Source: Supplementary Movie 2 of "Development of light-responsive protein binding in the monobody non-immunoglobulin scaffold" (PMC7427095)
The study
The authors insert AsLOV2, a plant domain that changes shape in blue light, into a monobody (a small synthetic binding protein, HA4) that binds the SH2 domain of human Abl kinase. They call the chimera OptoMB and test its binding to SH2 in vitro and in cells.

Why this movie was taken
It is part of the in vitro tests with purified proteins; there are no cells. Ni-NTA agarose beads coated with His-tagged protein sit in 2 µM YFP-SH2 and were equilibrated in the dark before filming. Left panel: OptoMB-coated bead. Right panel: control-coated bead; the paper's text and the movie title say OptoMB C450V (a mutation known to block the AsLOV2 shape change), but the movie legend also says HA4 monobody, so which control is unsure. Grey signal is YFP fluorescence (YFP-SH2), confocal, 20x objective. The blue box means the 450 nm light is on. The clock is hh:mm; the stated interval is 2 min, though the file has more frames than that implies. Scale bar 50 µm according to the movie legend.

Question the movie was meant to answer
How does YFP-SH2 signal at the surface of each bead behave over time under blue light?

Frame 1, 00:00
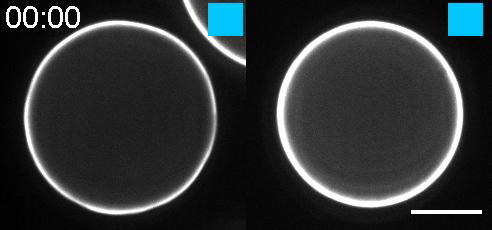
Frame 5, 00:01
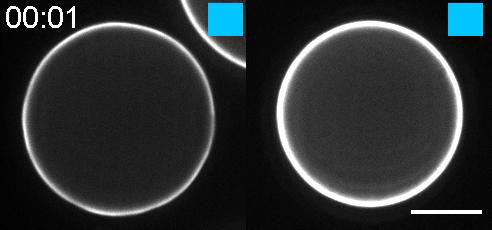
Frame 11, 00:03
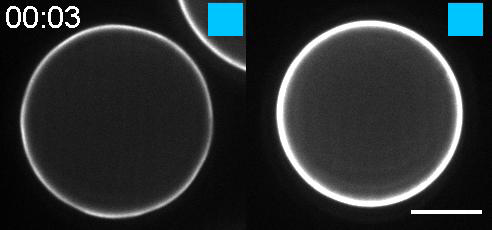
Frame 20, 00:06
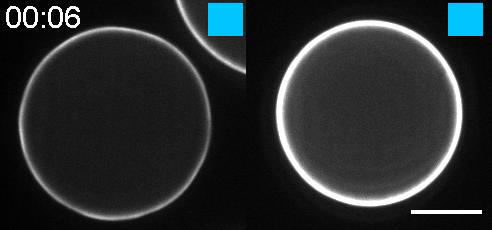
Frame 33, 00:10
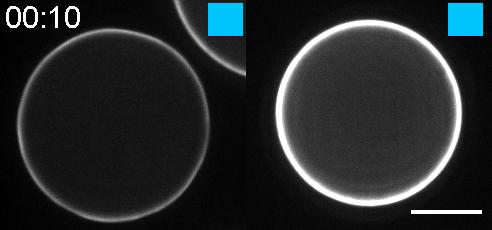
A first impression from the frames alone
The OptoMB signal falls in two phases, and the abrupt first step may not be only YFP-SH2 release. Frames: the OptoMB shell is clearly dimmer by frame 4 than at frame 1. The notes place a hold of about 40 s, then a drop within about one frame, and put the loss by frame 5 at one sixth or more (a lower bound, because the rim began saturated). The later decline is smooth at about 5% per minute. The control interior steps down about 4% at the same time. The light marker is on from frame 1, so either the light really starts at the step or the response lags. Established: AsLOV2 flavin fluoresces green and loses that fluorescence when the cysteine bond forms; C450V cannot form the bond. Inference: part of the step could be flavin fluorescence disappearing from densely coated OptoMB, which would look like prey loss and be small or absent in the control. The alternative is a fast-releasing, accessible pool of YFP-SH2 followed by a slower, recaptured pool. Cancellation of bleed-through is unlikely, since light coming on should add signal.

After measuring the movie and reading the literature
Sudden first dimming is mostly real protein release
When blue light reaches the bead, its shell loses about a sixth of its glow within 20 seconds while the surrounding liquid brightens, which fits bound protein leaving better than the light sensor's own glow going out, though the one direct test, beads without the bound protein, was not filmed.

Blue light should make bead-bound OptoMB let go of YFP-SH2. The first reader saw the shell hold for about 40 s, drop abruptly, then fade, and asked whether part of the drop was the LOV domain's own flavin going dark. The direct test, OptoMB beads without prey, was not filmed, so that question can only be bounded.

The shape is real in 2 of 2 OptoMB beads. Over half of the main rim is clipped at the start, so I used positions that never saturate. They stay within about 1% for three frames, lose about 17% in the next, then 4%, 3% and about 2% per frame. The neighbouring bead loses 12% in the same frame. Frames are about 20 s apart, not 2 min. A fit to the later decline, run backwards, leaves about 12% unexplained, so some loss is faster than the sampling. The single control bead drops about 4% in the same frame, ten times its usual scatter. With the dark bar over t=0 in Fig. 2b, this suggests that the LED came on between frames 3 and 4 and the blue box is wrong before that (inference).

The best evidence on cause lies outside the bead. In the step frame the liquid around the OptoMB bead brightens from 6.4 to 7.4 grey levels, while liquid around the control dims. Vanishing flavin cannot do this; departing YFP-SH2 can. An LED leak is the main worry. A constant leak does not fit the continued build-up after the step, but a leak could supply part of the jump. This is one field, and Movie 3 cannot check it because its background is clipped to zero. A bead-interior dip at light-off in Movie 3 is compatible with a small leak.

Other support is indirect: LOV2 is estimated about 50-fold dimmer than YPet; the lit off-rate is about 0.2 per second; and OptoMB-irFP leaves the cell membrane within about one 30 s frame.

The slow phase is far slower than the lit off-rate. Recapture by OptoMB that has returned to its dark state, and escape from a dense shell, are likely but untested. V416L beads look nearly empty by 8 min, though still bright at 2 min (by eye).

The control's 4% step has no settled cause, and a flavin share of similar size is not excluded.

Fig. 2c already plots the hold, fast fall and tail, and Fig. 2e repeats the shape, though the text does not discuss phases. The observation is sound; as biology it is ordinary.

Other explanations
(a) Flavin fluorescence loss. For: AsLOV2 glows green (498/522 nm) and goes dark quickly in blue light (PMC3867380). Against it as main cause: the liquid brightens; LOV2 is estimated about 50-fold dimmer than YPet (PMC7547724), and with Kd 0.19 µM in 2 µM prey most sites should be filled, so a few per cent is expected (inference; depends on excitation line and free prey). Main cause: about 4%. A 1-4% share: possible, untested. 
(b) Common instrument or photophysical step (YFP dark state under 450 nm, small focus/excitation change). Fits the control's ~4%: ratio 0.96 inside and outside but 0.93 on the outer rim flank, where a +0.05 px change in radius may contribute. Cannot give the remaining ~13%. Cause unresolved. 
(c) LED leak brightening the liquid. Against: the control liquid falls under the stated identical illumination, and a constant leak does not fit the later accumulation. For: in Movie 3 the neighbour bead's unclipped interior dips 3.80 to 3.43 when the LED goes off, then rises; this fits a small leak or transient recapture. Leak as the sole cause of the liquid's rise: about 12%. Even then the shell step stands. 
(d) Clipping artefact: rejected; the step is in never-clipped pixels of 2 of 2 beads. 
(e) Lagged response, light on from frame 1: less likely, as the control steps at the same frame.

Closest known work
PMC7427095 (source, opened): same experiment; Fig. 2c already plots the hold, fast fall and slow tail. Left as new: only the brightening of the liquid at the step, and the small shared step in the control. PMC7426870 (sister OptoNB paper, passages opened): same bead assay with a toggled 450 nm LED, but mCherry prey and binder diluted 200:1 to 1000:1 in EGFP; no discussion of two phases or flavin in the passages read. PMC3867380 (passages opened): AsLOV2 fluorescence lost in blue light, back with 55 s, quantum yield 0.13; no prey, no beads. PMC7547724 (passages opened): LOV2 about 50-fold dimmer than YPet, with a bleed-through warning. PMC4557296 (abstract only, not opened): rebinding slows dissociation from multivalent chromatin; same principle, different system.

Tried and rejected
Movie 3 as a leak test: a first look at a solution region at LED-off was dropped, because 95-100% of that background is zero. Movie 3 first step: ring partly clipped, only 6 unclipped positions; flanks fall 6-27% in the first frame, unevenly. Its illuminated bead's interior rises 13.98 to 15.11 at frame 2 before falling, which fits inward release or leak; the other bead's rises 0.4. Radial test for a separate outer pool: step and later losses share a centroid (-0.93, -0.98, -0.91 px); the step is narrower (SD 2.8 against 3.8-4.0), not interpretable at this resolution. Light-off recovery as a flavin signature: 91 s and about 700 s, not diagnostic because rebinding waits on the same LOV reversion; the 'unilluminated' bead also recovers (86 s, 279 s), so it was probably reached by stray light. One recovery fit failed on array length and was rerun. Searches on YFP photobleaching did not settle the control step. Movie 1 is a structural model, not opened.

